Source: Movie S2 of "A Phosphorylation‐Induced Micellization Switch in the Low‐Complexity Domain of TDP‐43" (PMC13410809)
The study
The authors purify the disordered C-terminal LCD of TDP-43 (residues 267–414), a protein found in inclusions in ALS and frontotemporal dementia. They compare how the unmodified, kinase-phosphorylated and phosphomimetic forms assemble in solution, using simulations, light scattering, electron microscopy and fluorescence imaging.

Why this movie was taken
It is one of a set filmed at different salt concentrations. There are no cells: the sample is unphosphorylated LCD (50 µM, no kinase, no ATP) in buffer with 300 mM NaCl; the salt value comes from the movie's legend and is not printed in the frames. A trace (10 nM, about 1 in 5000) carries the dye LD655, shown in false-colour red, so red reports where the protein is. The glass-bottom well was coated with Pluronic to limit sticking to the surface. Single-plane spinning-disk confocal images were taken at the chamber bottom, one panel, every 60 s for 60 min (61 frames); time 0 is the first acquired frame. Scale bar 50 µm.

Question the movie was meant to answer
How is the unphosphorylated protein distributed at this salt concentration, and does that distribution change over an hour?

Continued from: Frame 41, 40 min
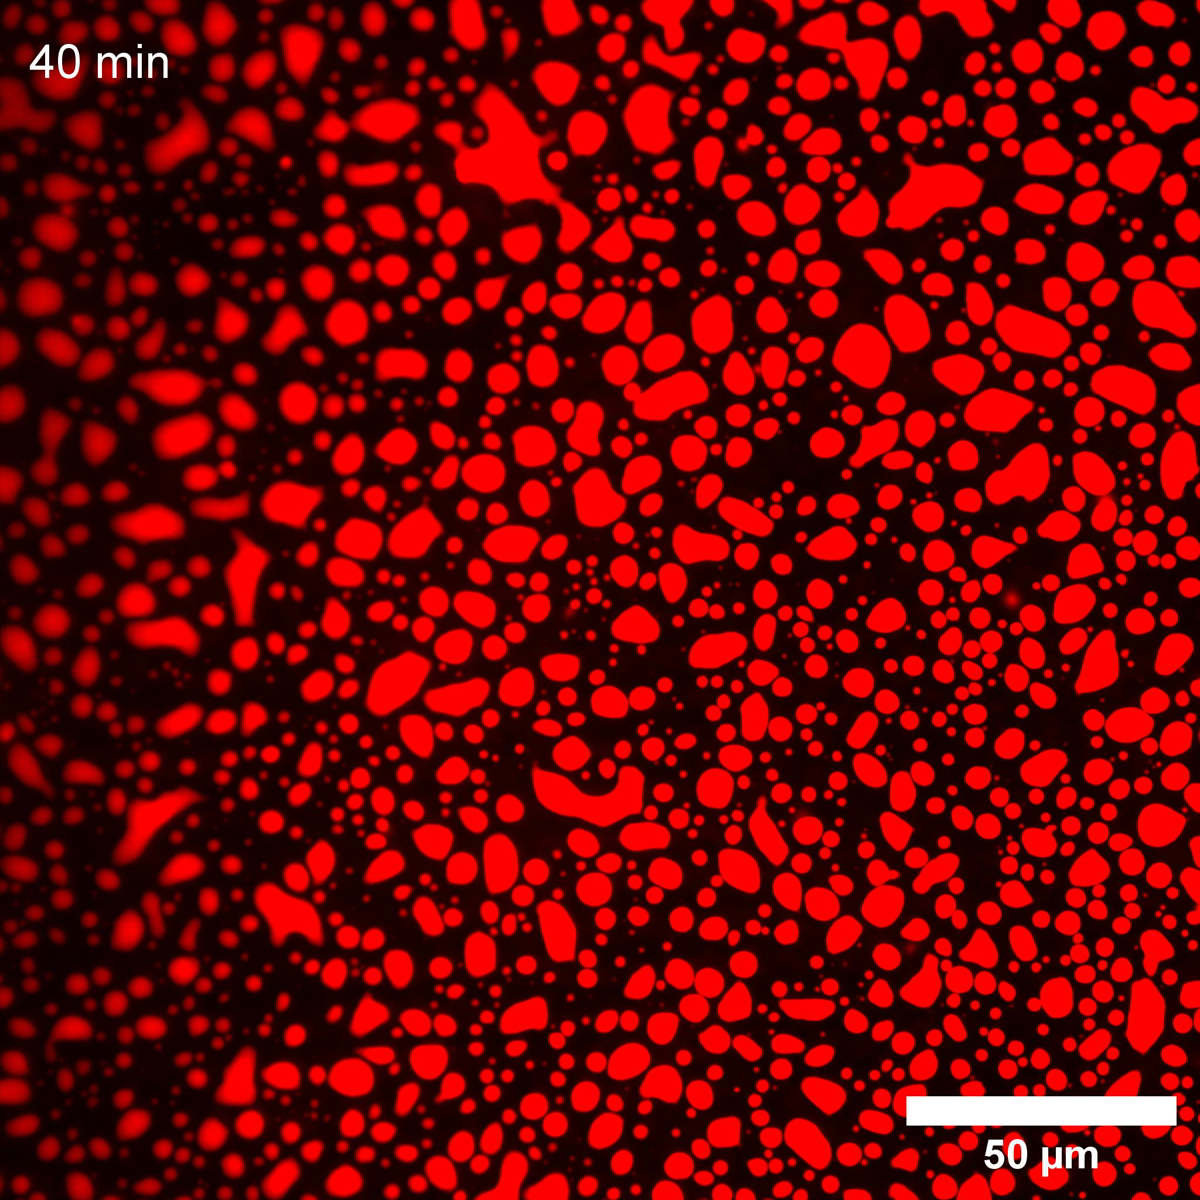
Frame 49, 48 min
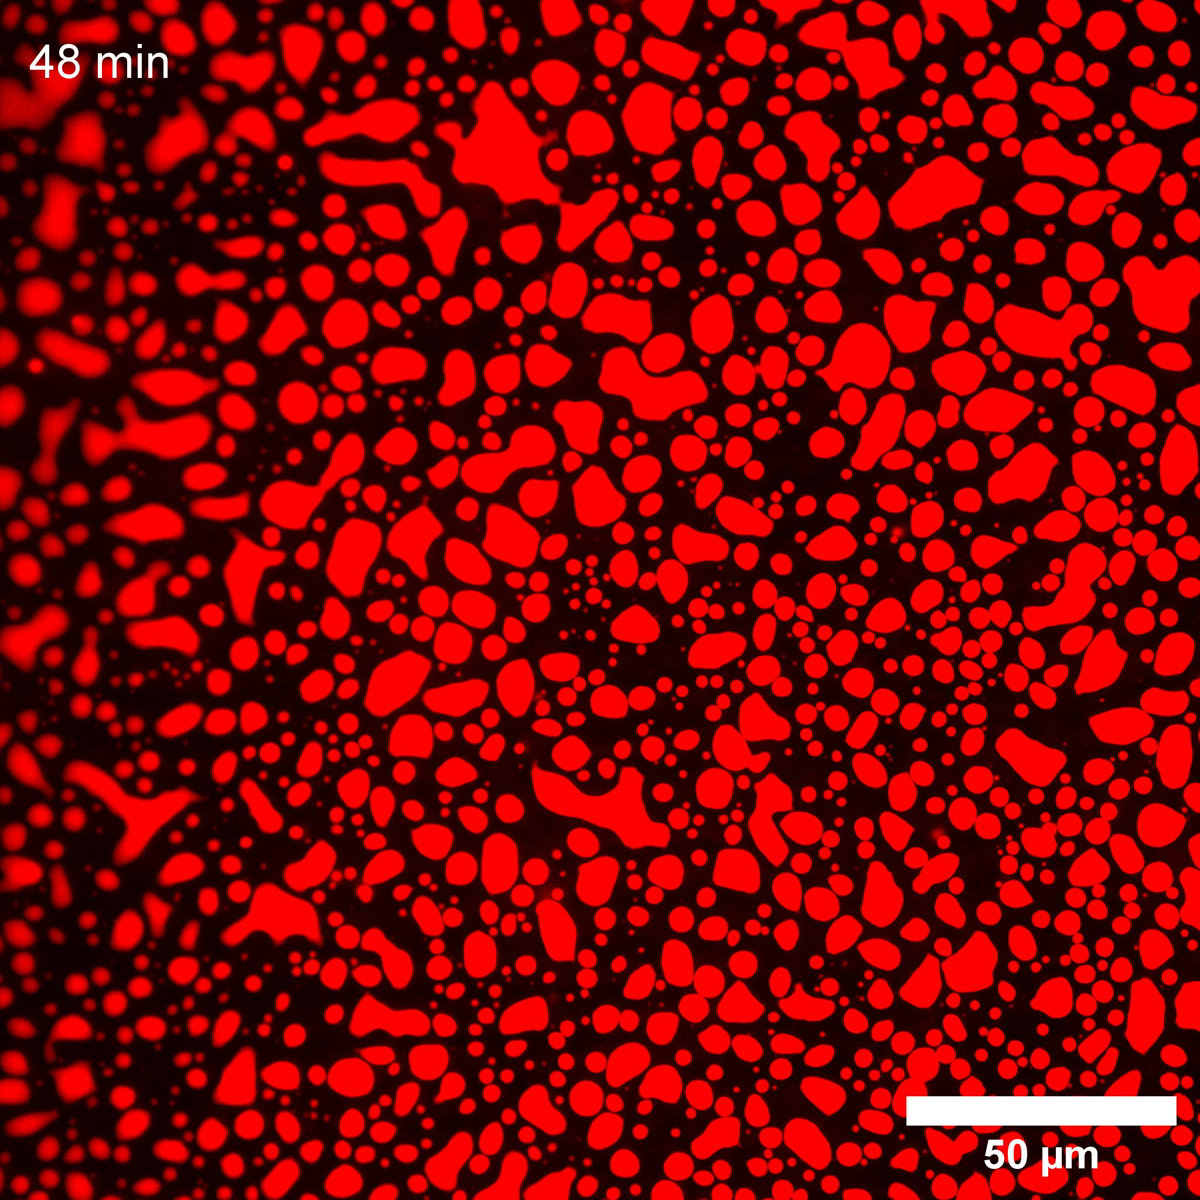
Condensed LCD is still coarsening by coalescence, and joins now occur across sizes: most involve the many mid-sized droplets, but each of the largest bodies remains the likeliest to meet a partner. In the in-focus part, separate bodies fall from about 630 to 520 in eight minutes. An oblong beside the angular body draws in neighbours to become a long, bent strand by 44 min. The U gains a lower tail by 43 min, and another droplet bridges to its neighbour between 47 and 48 min.

Relaxation varies: one fused pair is irregular at 45 min and a smooth oval by 47 min, though its length hardly changes, whereas a peanut-shaped pair formed by 43 min still has its waist at 48 min. That spread again fits local pinning, with gelation still possible.

The angular body's lower tail takes in a neighbour at 45 min. The thin neck that ties the tail to the main body dims slightly as it narrows, but no clear gap opens by 48 min. A free liquid thread would be expected to fill or pinch off, so a neck held for nine minutes probably sits on pinned edges or is very viscous. New droplets now appear in open gaps only about once a minute there, partly because little open floor is left. Small isolated droplets persist, so ripening remains minor.

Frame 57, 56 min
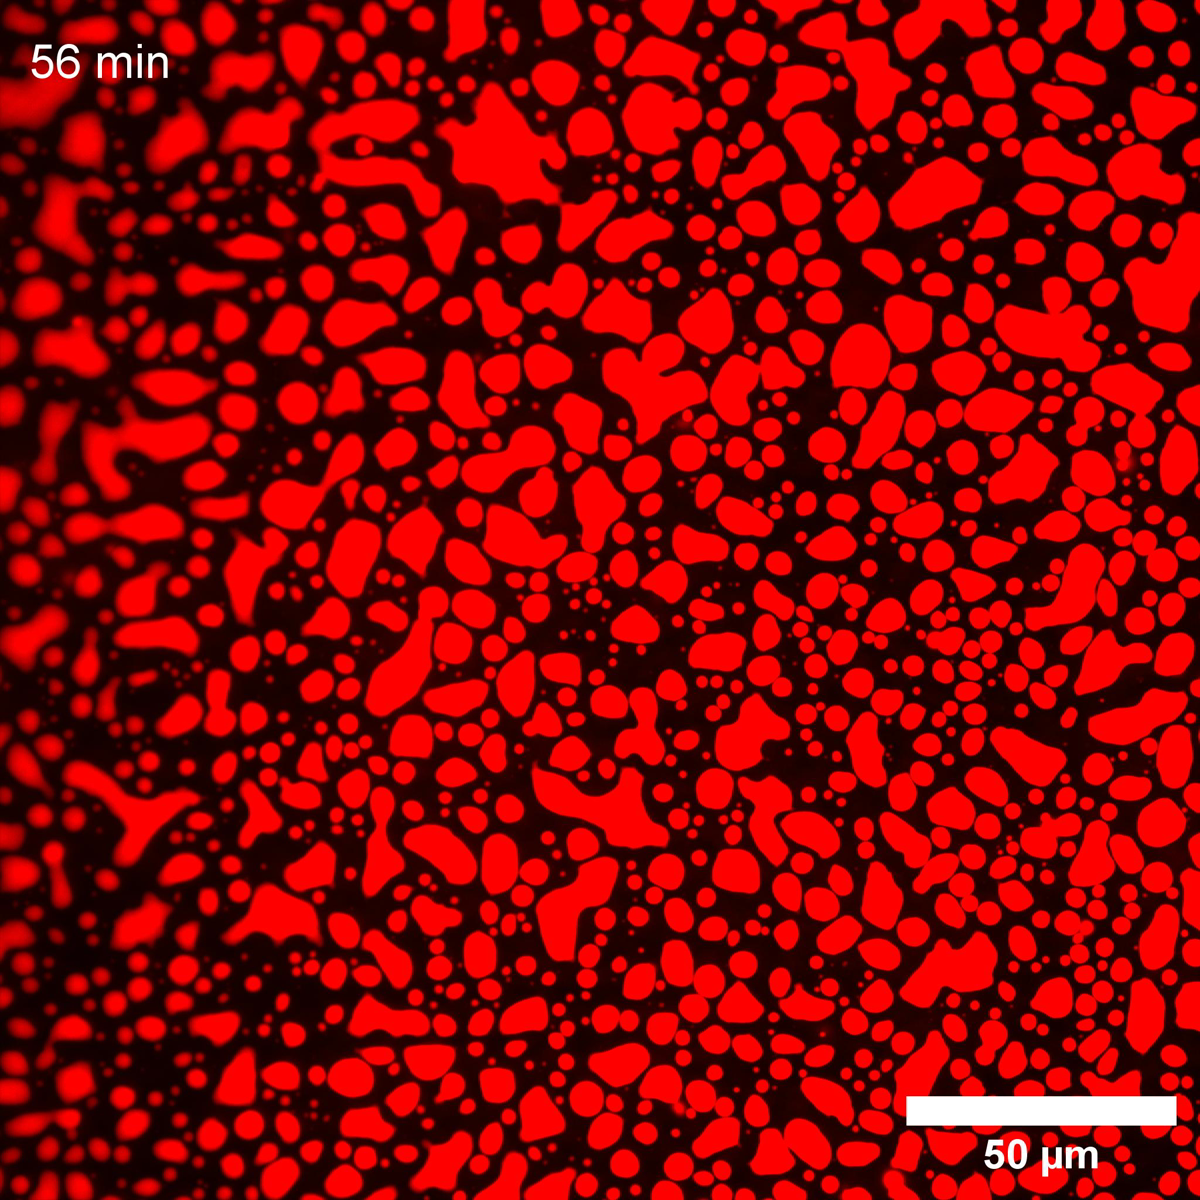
Condensed LCD is still coarsening by coalescence and still flows, but many bodies now stay irregular. One branched body takes on a tail at 52 min, which widens within a minute. Between 55 and 56 min it fuses with an oval droplet that had sat in its bay since at least 48 min. Lying close is therefore not enough: pinned edges probably keep neighbours apart until slow spreading or a newly landed droplet closes the gap. A few blurred LD655 spots suggest settling continues.

Two closely apposed droplets become one notched body by 51 min, which is more compact at 56 min. By contrast, a body that gained a long lobe at 49 min remains stretched seven minutes later, and the three-armed body hardly changes. This mixture still favours patchy pinning over uniform hardening, though shape alone cannot exclude local gelation. Small isolated droplets persist, so ripening remains minor, and no network spans the field.

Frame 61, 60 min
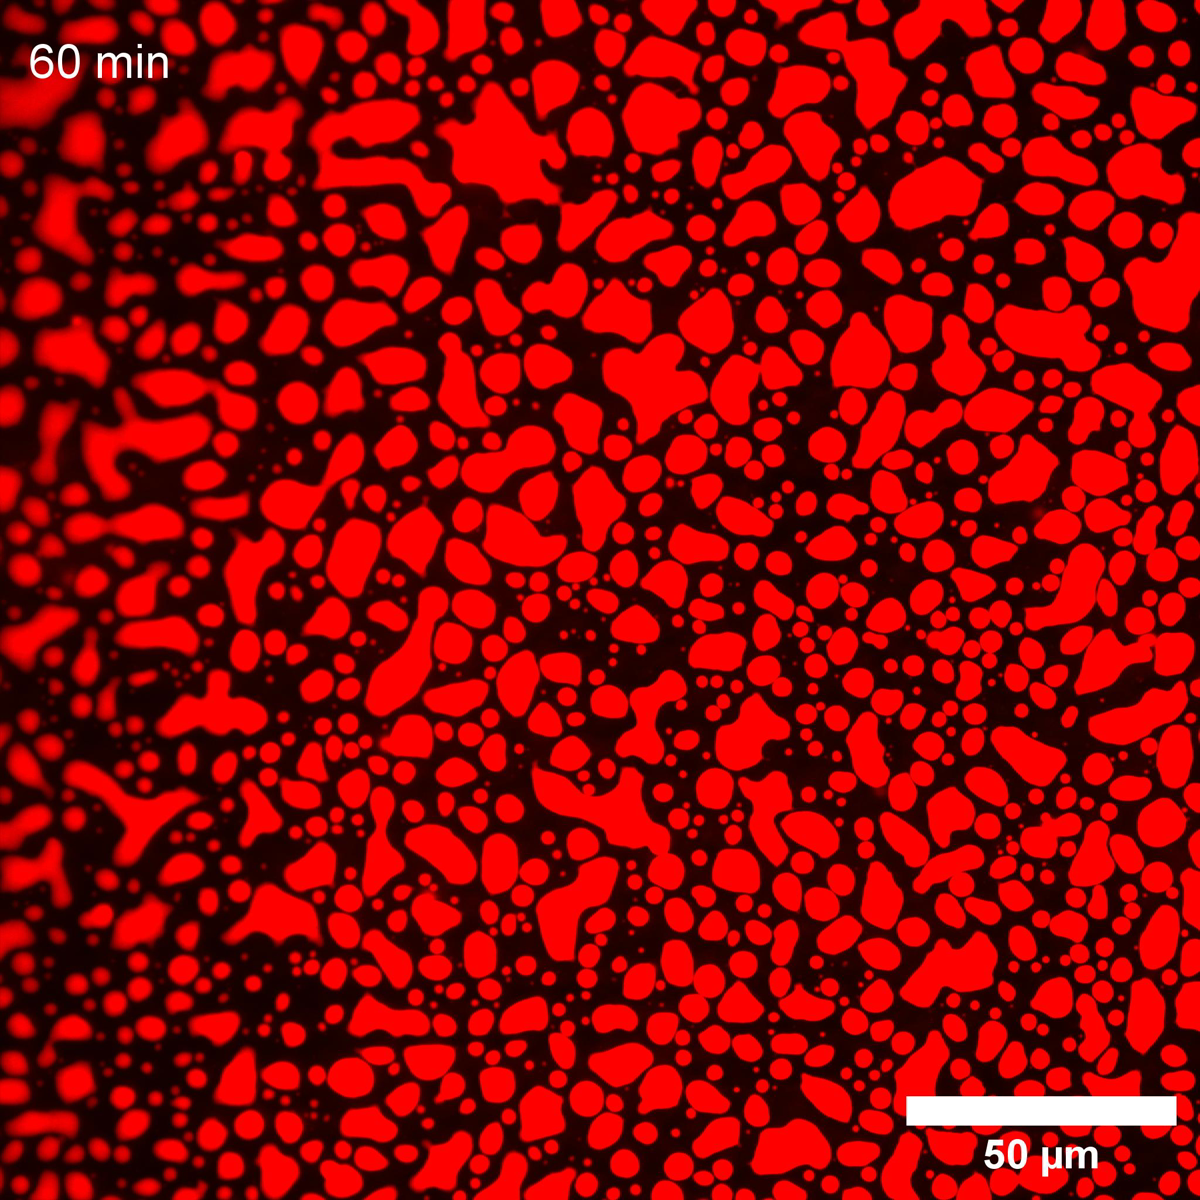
At the end of the hour, condensed LCD is still fusing on the chamber floor, while visible settling has become sparse but can now be linked to individual joins. A blurred LD655 spot lies beside a large rounded droplet at 57 min, and by 58 min that droplet has gained a pointed cap. Another spot at 56 min precedes the widening of the droplet next to it by 57 min. This strengthens the idea that arriving material bridges neighbours.

By 59 min, three separate droplets have become one T-shaped body, and two more pairs become necked bodies between 59 and 60 min. The branched body that fused at 56 min fills much of its notch, so protein still flows, while the pointed cap persists and the three-armed body hardly changes.

Over the hour, unphosphorylated LCD at 300 mM NaCl stays condensed and coarsens from small round droplets into fewer, larger, often irregular bodies. In the in-focus part, separate bodies rise to about 800 near 20 min, then fall by nearly half to about 420, while condensate comes to cover nearly 60% of the floor. Small droplets survive, favouring coalescence over ripening. Pinning probably limits rounding, but separating it from gradual gelation would require a mobility measurement such as photobleaching recovery.

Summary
Unmodified TDP-43 LCD separates into protein-rich condensates that settle, fuse and only partly relax on the chamber floor. At 0 min the protein already occupies hundreds of mostly round droplets in a depleted solution, so demixing began before filming. In other work hydrophobic and aromatic contacts hold the chains together while salt weakens their repulsion (PMC10996529); the movie tests neither.

Two phases follow. In the first 20 min settling leads: in the in-focus part of the floor, resolvable bodies rise from about 175 to 800, many appearing already about 2 µm wide, and blurred spots above the surface point to sedimentation, though local growth or spreading may add to coverage. After about 24 min fusion leads: new droplets in open gaps become rare and the count falls to about 420 at 60 min, while condensate cover keeps rising, from about 20% at 16 min to nearly 60%. By 32 min elongated and lobed bodies are common, and by 40 min the largest is about 35 µm long.

Necks fill and some fused pairs smooth out, so at least part of the condensate flows throughout. Other bodies keep their shape for many minutes, probably because their edges are pinned, with local gelation also possible. Coalescence and settling dominate the visible coarsening.

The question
The movie answers both parts clearly for the chamber floor. At 300 mM NaCl, LD655-reported LCD is concentrated in separate condensates from 0 min, and the distribution changes greatly over the hour. Small, round, sparse droplets (0 min) become a crowded population (16 min), then fewer, larger and more irregular bodies (32, 48 and 60 min). At 60 min they cover much of the floor without forming one network across the field.

It answers only partly for the whole sample. A single bottom plane favours settled material, so greater coverage does not show that more protein has condensed, and the signal saturates in many droplets, so it cannot report their concentration. In the companion movies unmodified LCD also forms fusing droplets at 150 and 500 mM NaCl, whereas kinase-phosphorylated LCD at 150 mM stays uniform from 0 to 60 min. This movie alone cannot show salt dependence, and shape cannot establish material state.

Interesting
1. Necks fill within minutes, yet some fused bodies stay irregular, such as the three-armed body at 48 and 60 min; the thin neck joining the largest angular body to its tail from 39 min shows no clear break by 60 min. Patchy surface pinning is my preferred explanation (moderate confidence); gelation could contribute. Photobleaching recovery at different ages, and fusion of suspended droplets held by optical tweezers, would separate these.

2. Small droplets survive beside much larger ones to 60 min. Most that vanish are overrun by neighbours; very few simply fade. Ripening may be slow because little protein dissolves or interfacial tension is low, though new arrivals could replace lost droplets. Persistence of some individuals is fairly certain; the cause is not. Tracking droplets after removing suspended material, and measuring the dilute concentration, would test this.

3. Close neighbours can remain separate for minutes, as with the oval that sat in a bay from at least 44 min until it fused at 55–56 min. Joining may need a landing droplet or slow edge movement to close the gap (moderate confidence; landing coincided with few joins). Fast three-dimensional imaging, with and without continued sedimentation, would show which.

